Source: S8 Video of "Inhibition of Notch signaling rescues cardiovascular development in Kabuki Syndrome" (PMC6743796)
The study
The authors made zebrafish lacking Kmt2d, a histone methyltransferase often mutated in Kabuki Syndrome, examined how their heart and blood vessels form, and tested what blocking Notch signalling with the drug DAPT does.

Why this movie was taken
It belongs to a set of four comparing wild-type and kmt2d mutant embryos given DAPT or only its solvent, DMSO, from 1 to 2 days post fertilization (dpf), then washed. By the caption this is the DMSO-treated kmt2d zy59 mutant. The living, anaesthetised embryo is in agarose, in side view with the head to the left, at the region where the aortic arches develop. Endothelial and endocardial cells carry kdrl:GFP; the image is grayscale and inverted, so GFP is dark. Single panel; each frame is a confocal maximum projection. Filming began at 2 dpf, with images stated as every 20 min for about 10 h, but the file has 20 frames and no clock, so exact timing is unsure. Scale bar 50 µm.

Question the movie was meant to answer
How do endothelial cells and vessels in the aortic arch region behave over these hours in a mutant without the drug?

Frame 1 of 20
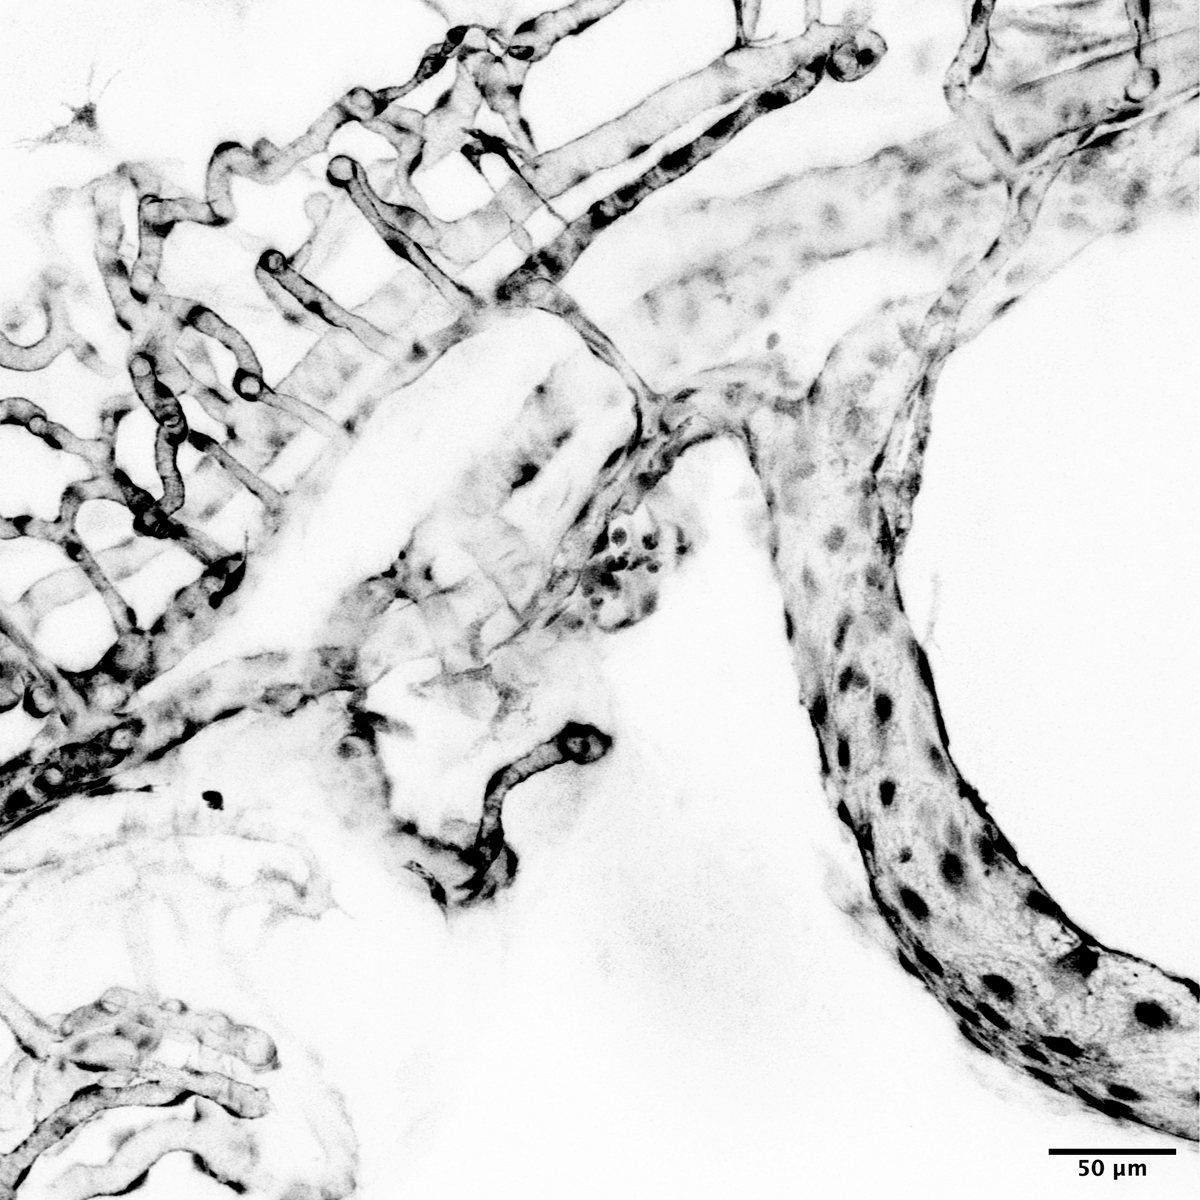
The kdrl:GFP reporter marks the endothelium linking the embryo's head, trunk and heart. Normally, the aortic arches carry blood from the heart through the pharyngeal region to the dorsal aortae, head arteries feed capillaries, and cardinal veins return blood to the heart. New vessels form as endothelial cells migrate, sprout, join and open lumens, with Notch helping to limit how many become sprouting tip cells and to set arterial identity. Kmt2d methylates histone H3 lysine 4, mainly at enhancers, so its loss could disturb these choices. This mutant received only DMSO, so it shows the unrescued baseline against which DAPT's block of γ-secretase, and so of Notch, is judged.

The venous network and most of the hindbrain network are already built. The wide vessel curving ventrally, probably the common cardinal vein, has a continuous wall of flattened endothelial cells with dense, GFP-rich nuclei, and most hindbrain vessels are open tubes. Hindbrain growth is unfinished, though: an isolated filopodia-bearing cell sits at its edge, and a dense spindle-shaped cell raises a thin tip from the longitudinal hindbrain vein. In the arch region, a cluster of rounded, partly hollow endothelial profiles hangs below the venous floor, where posterior arches would be expected, and a first-arch trunk bends into a short tube with a swollen end, probably the opercular artery. In wild type, the fifth arch sprouts at about 48 h and becomes a tube by 60 h (PMC10114070), so these could be arches at an early stage; one frame cannot show whether they are delayed or misdirected.

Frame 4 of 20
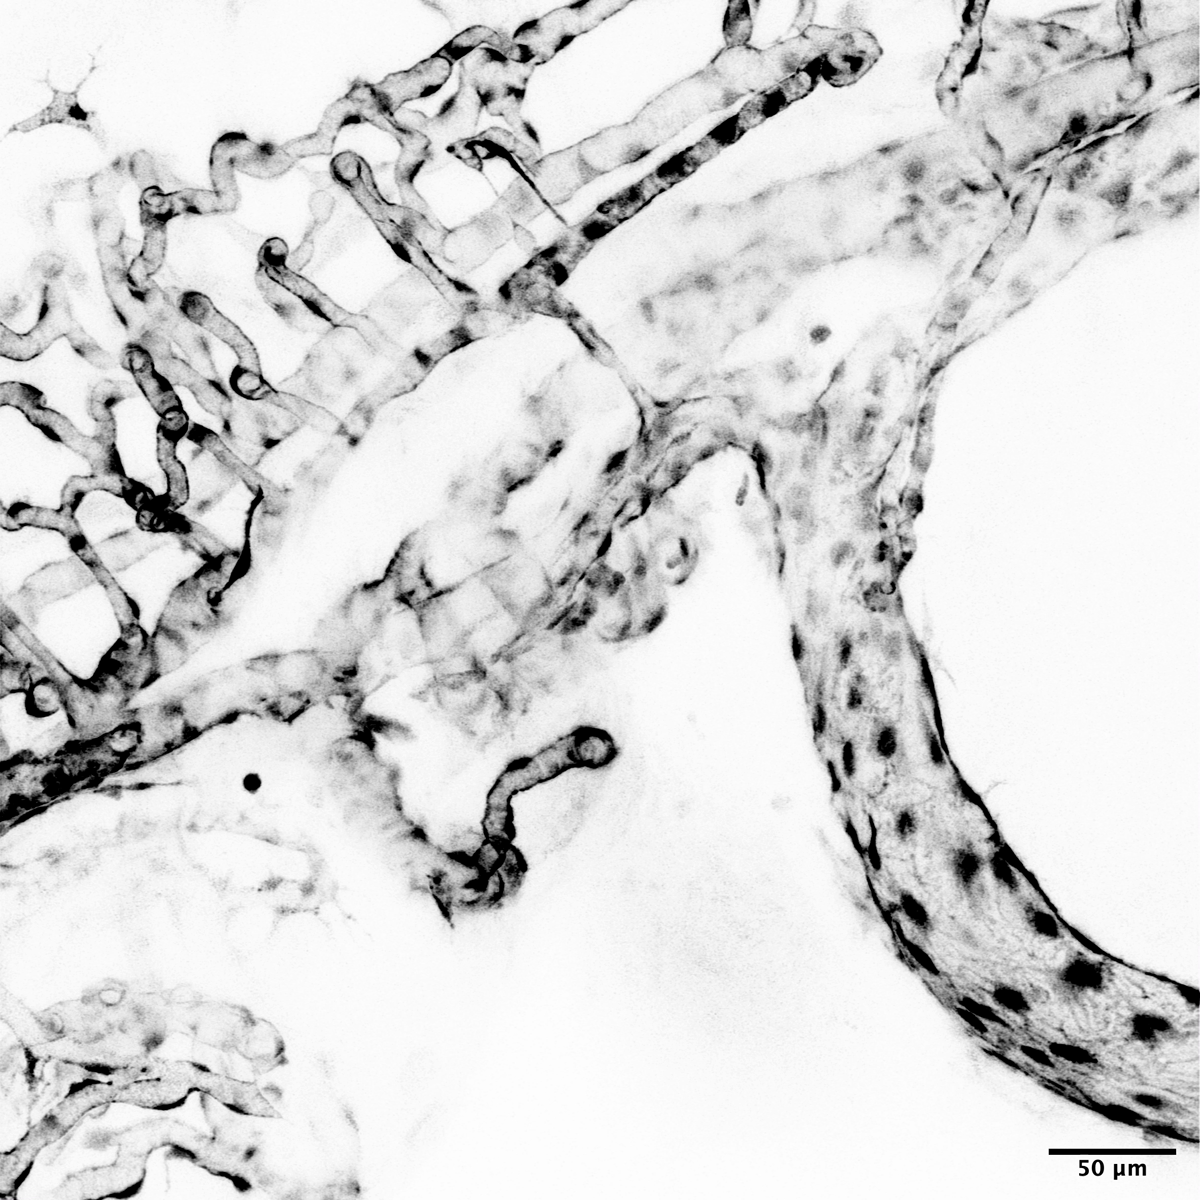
A hindbrain endothelial cell is sprouting while cells in the arch cluster reorganise in place. The spindle-shaped cell on the longitudinal hindbrain vein drives its tip dorsally, lengthening from about 25 to 50 µm in three frames, as a tip cell invading neural tissue would.

In the arch cluster, the many small, dense round bodies seen at first become fewer, while two pale cups with thin curved walls stand out below the venous floor. They may be arch buds with local lumens, but the dense bodies could be fragments of dying cells or mobile rounded cells; kdrl:GFP alone cannot distinguish these. A similar group of rounded, bubble-like profiles gathers at the cardinal vein's posterior margin, where a narrow vessel meets it, so this behaviour is not confined to the arch cluster.

The short tube does not lengthen, staying near 90 µm, but its narrow middle widens and its swollen end reads as a clear ring. It is therefore more likely a lumenised tube inflating and turning through depth than a blind sprout. The large vein keeps a continuous wall while its nuclei shift modestly, so established endothelium remains intact as the arch-region cells change shape.

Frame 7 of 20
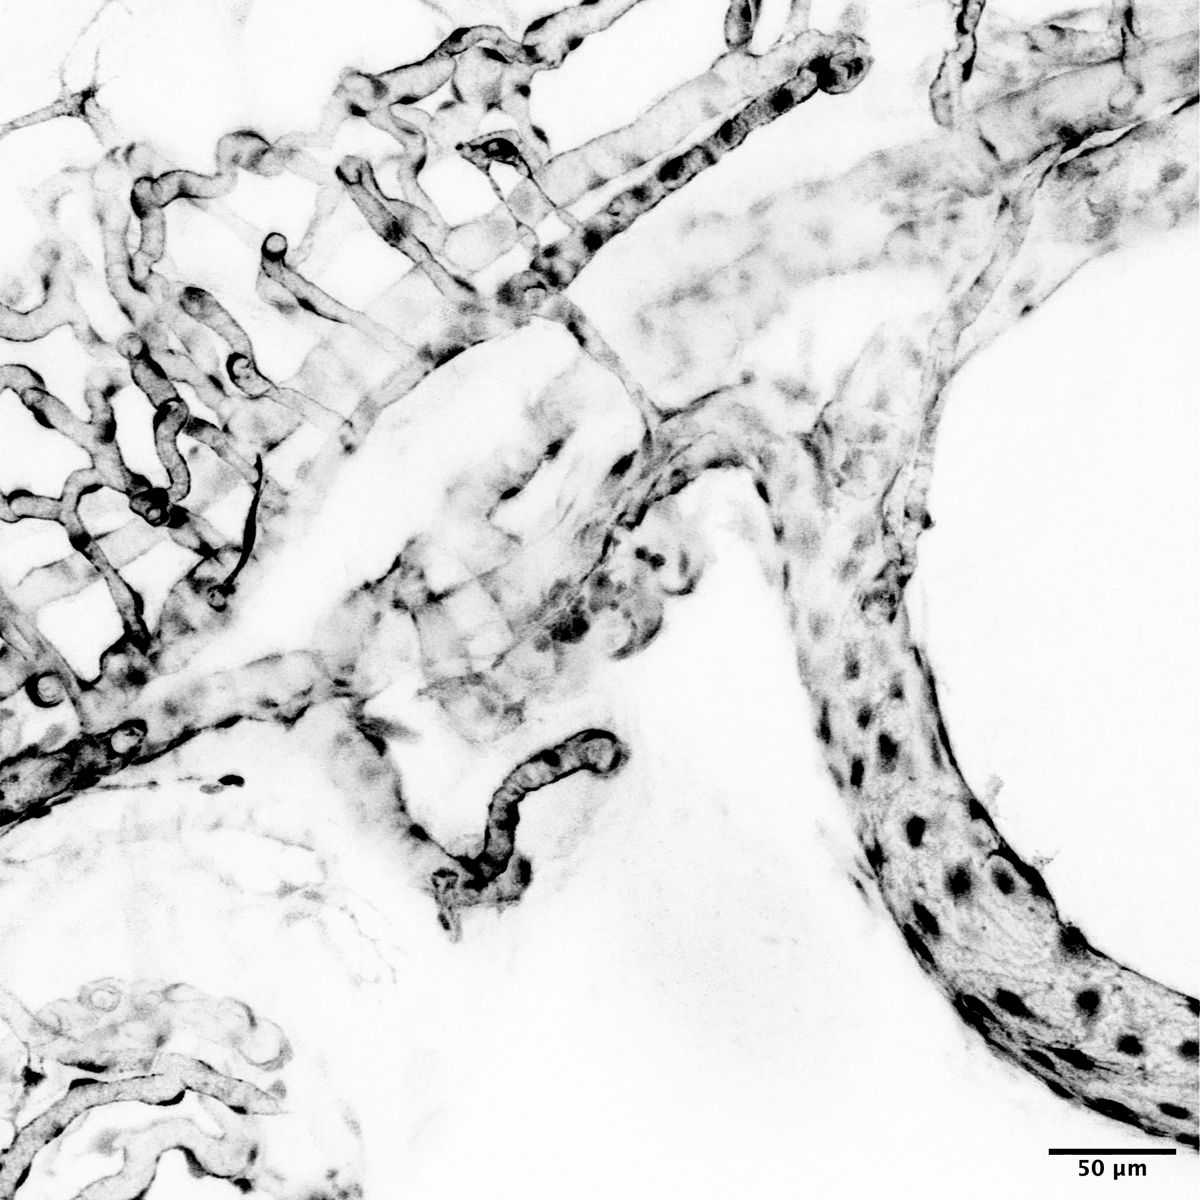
Endothelial cells in the head keep sprouting while the arch cluster still forms no clear new vessel. The hindbrain spindle cell extends to about 60 µm, still narrow and solid. At the hindbrain's edge, the branched, filopodia-bearing cell lengthens its arms, one toward the nearest vessel and others dorsally, as a tip cell exploring for partners would. Beside an open hindbrain vessel, a dense cell now has two thin processes spanning to the longitudinal vein, where one was obvious before. The mutant endothelium can therefore still sprout, at least in the head.

In the cardinal vein, a large, dense cell near the posterior wall and its neighbour give way between two frames to smaller, separated nuclei, so the wall is probably gaining cells by division. Fine, faint tufts appear along this edge, possibly membrane protrusions.

Below the large anterior head vessel, the isolated round cell changes shape from frame to frame. A second, paler cell appears further forward, nears it by about 15 µm per frame and ends up beside it. The pair therefore look like separate mobile cells, perhaps blood or immune cells, rather than the products of one division.

The arch cluster's dense bodies return, some briefly crossing the rim of the posterior cup, which fits mobile rounded cells better than steady lumen growth, though dying fragments remain possible. The short tube widens slightly more without lengthening.

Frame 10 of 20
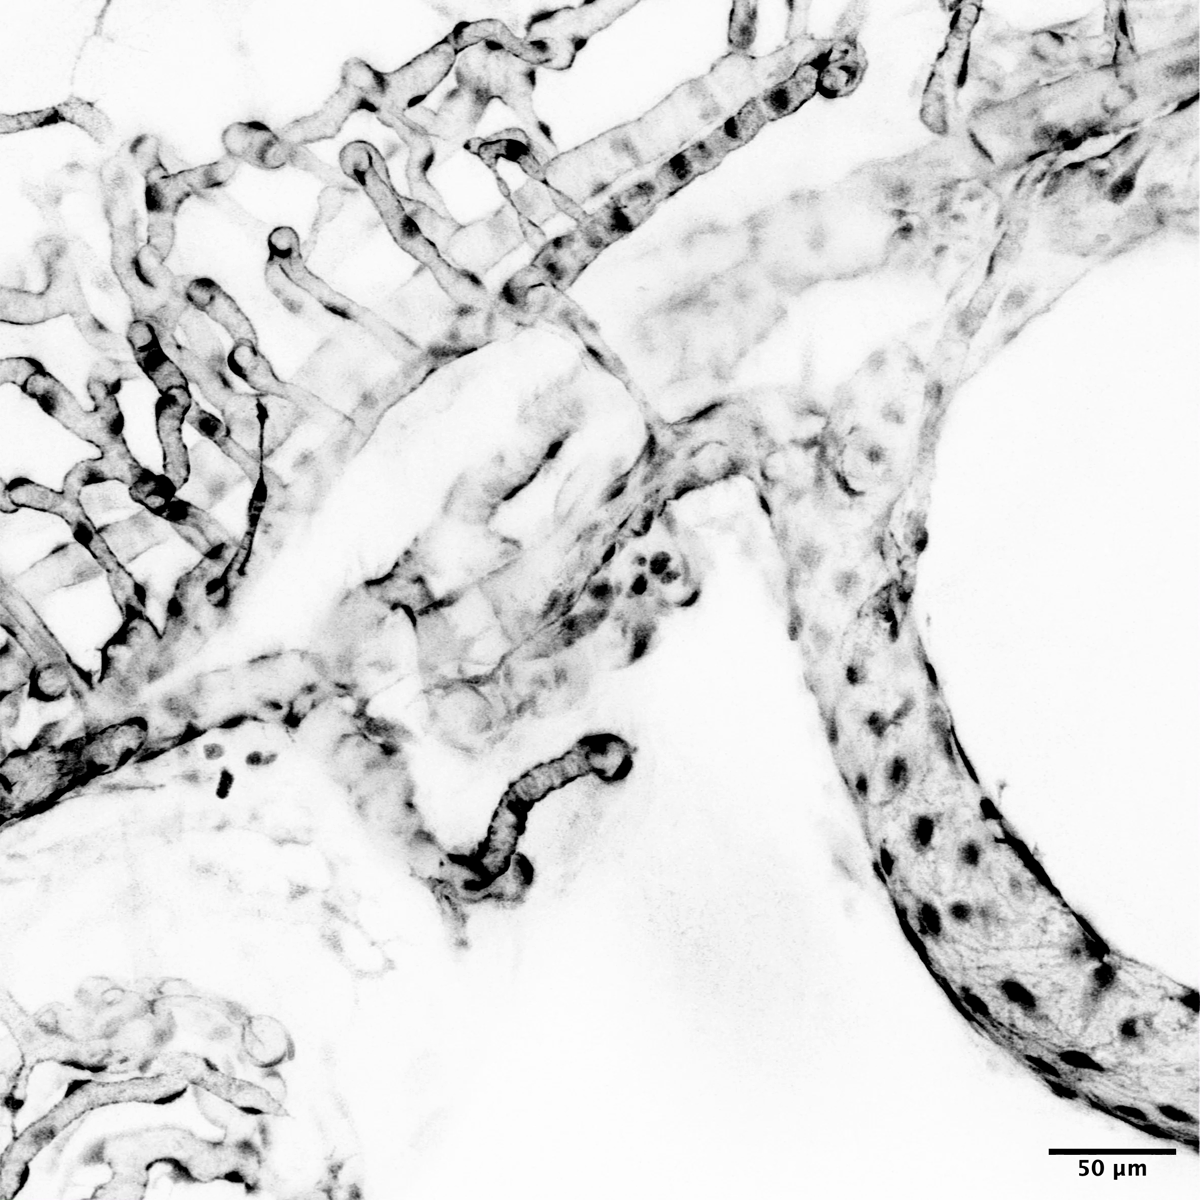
Endothelial cells in the head are turning sprouts into vessels. The branched cell at the hindbrain's edge loses most of its fine arms, keeping one long dorsal process, and thickens into a tube-like segment against its neighbour. The dense cell with two processes opens a pale lumen along one of them, making a curved tube down to the longitudinal vein, while the other is still thin. The hindbrain spindle cell keeps growing and its fine tip nearly reaches the vessel above, so it is building a bridge between two existing vessels.

The cardinal vein probably gains more cells: within its intact wall, one dense nucleus appears to give way to two smaller, separated ones, as after division, though shifting, overlapping neighbours could mislead.

The isolated cells below the anterior head vessel now number three. They differ in density and shape, and the third appears nearer the vessel, so separate mobile cells fit better than fragments of one cell.

The arch cluster again rearranges. The anterior cup shrinks to a narrow dense crescent, while the posterior cup persists and several dense bodies gather in or above it, perhaps mobile cells or debris. The short tube keeps its length, about 90 µm, and no new arch is evident.

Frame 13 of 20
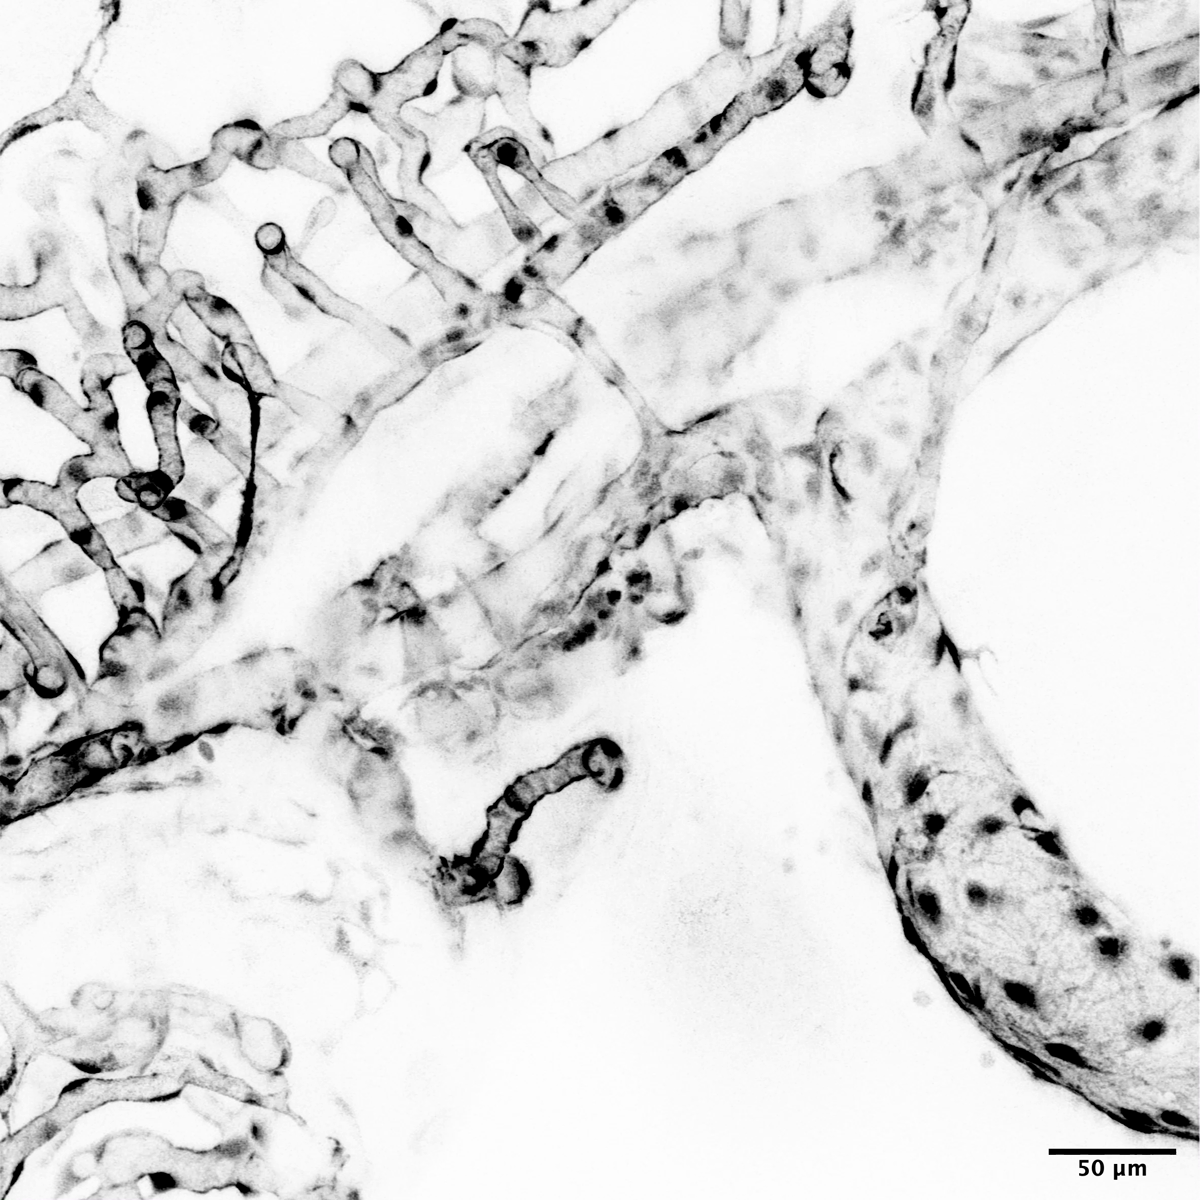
The cardinal vein is remodelling and widening. Ventrally, its dense, edge-on posterior wall gives way to a paler sheet with separate nuclei, and the vein broadens from about 63 to 75 µm, so these cells are probably spreading, although the wall could also be tilting. Small dense bodies crowd this edge partway through and then mostly disappear, perhaps as shed fragments or passing rounded cells. Higher up, an edge cell extends branched, filopodia-like protrusions, and a rounded pocket in the vein now holds several dense bodies, much like those in the arch cluster.

The isolated cells below the anterior head vessel leave their place. A dense round cell appears against the vessel's floor as they go, and a pale one remains forward, so migration explains the loss at least as well as death and clearance.

In the hindbrain, connections are made. The spindle cell's tip reaches the vessel above, leaving a dense, continuous strand with no clear lumen along most of its length. The second process of the two-legged cell opens as well, so both are now tubes down to the longitudinal vein. At the hindbrain's edge, the branched cell joins its neighbours in a thickened three-way junction.

The arch cluster rearranges without producing a clear new arch: its anterior cup dwindles to a faint, spiky remnant and the posterior cup persists. The short tube does not lengthen.

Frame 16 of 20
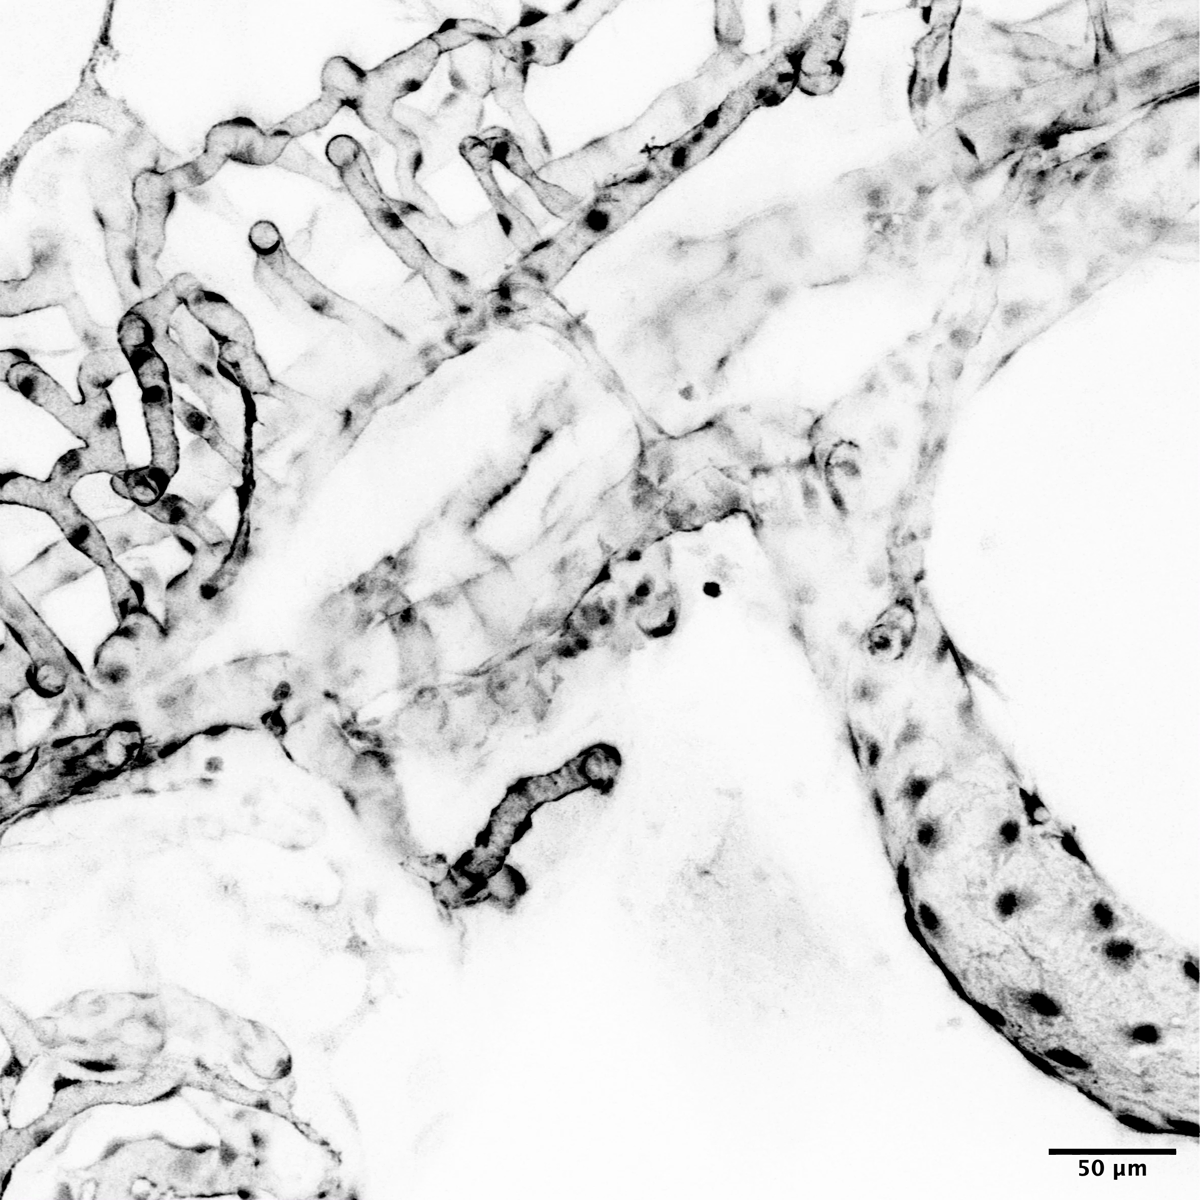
Endothelial cells in the arch cluster are still turning over rather than building an arch. The crowd of dense bodies thins and the remnant of the anterior cup disappears, leaving the posterior cup, whose closed end does not move away from the venous floor. A compact, very dense body appears abruptly in the open space between cluster and vein. It may be a shed, dying cell, but a rounded migrating cell also fits. The short tube shortens slightly in projection, and its outline becomes more uneven.

Assembly continues elsewhere. The three-way connection at the hindbrain's edge broadens and shows a paler interior, so its lumen is probably opening or inflating. The deeper strand is still mostly solid, but a first pale slit appears between dense walls near its ventral end, so its lumen is probably beginning there. Where the first-arch trunk leaves the anterior head vessel, a dense cell sends a thin process ventrally along the trunk's front, about 15 µm long, which may be a new sprout. Near the vein's dorsal junction, a crescent-shaped profile opens into a ring, perhaps a small vessel turning through depth.

The vein's edge cell persists and redirects its protrusions ventrally along the wall, as a cell probing for a route might. The nearby pocket becomes rounder and keeps its dense contents, which fits retained debris or clustered cells, while surrounding wall nuclei shift only modestly.

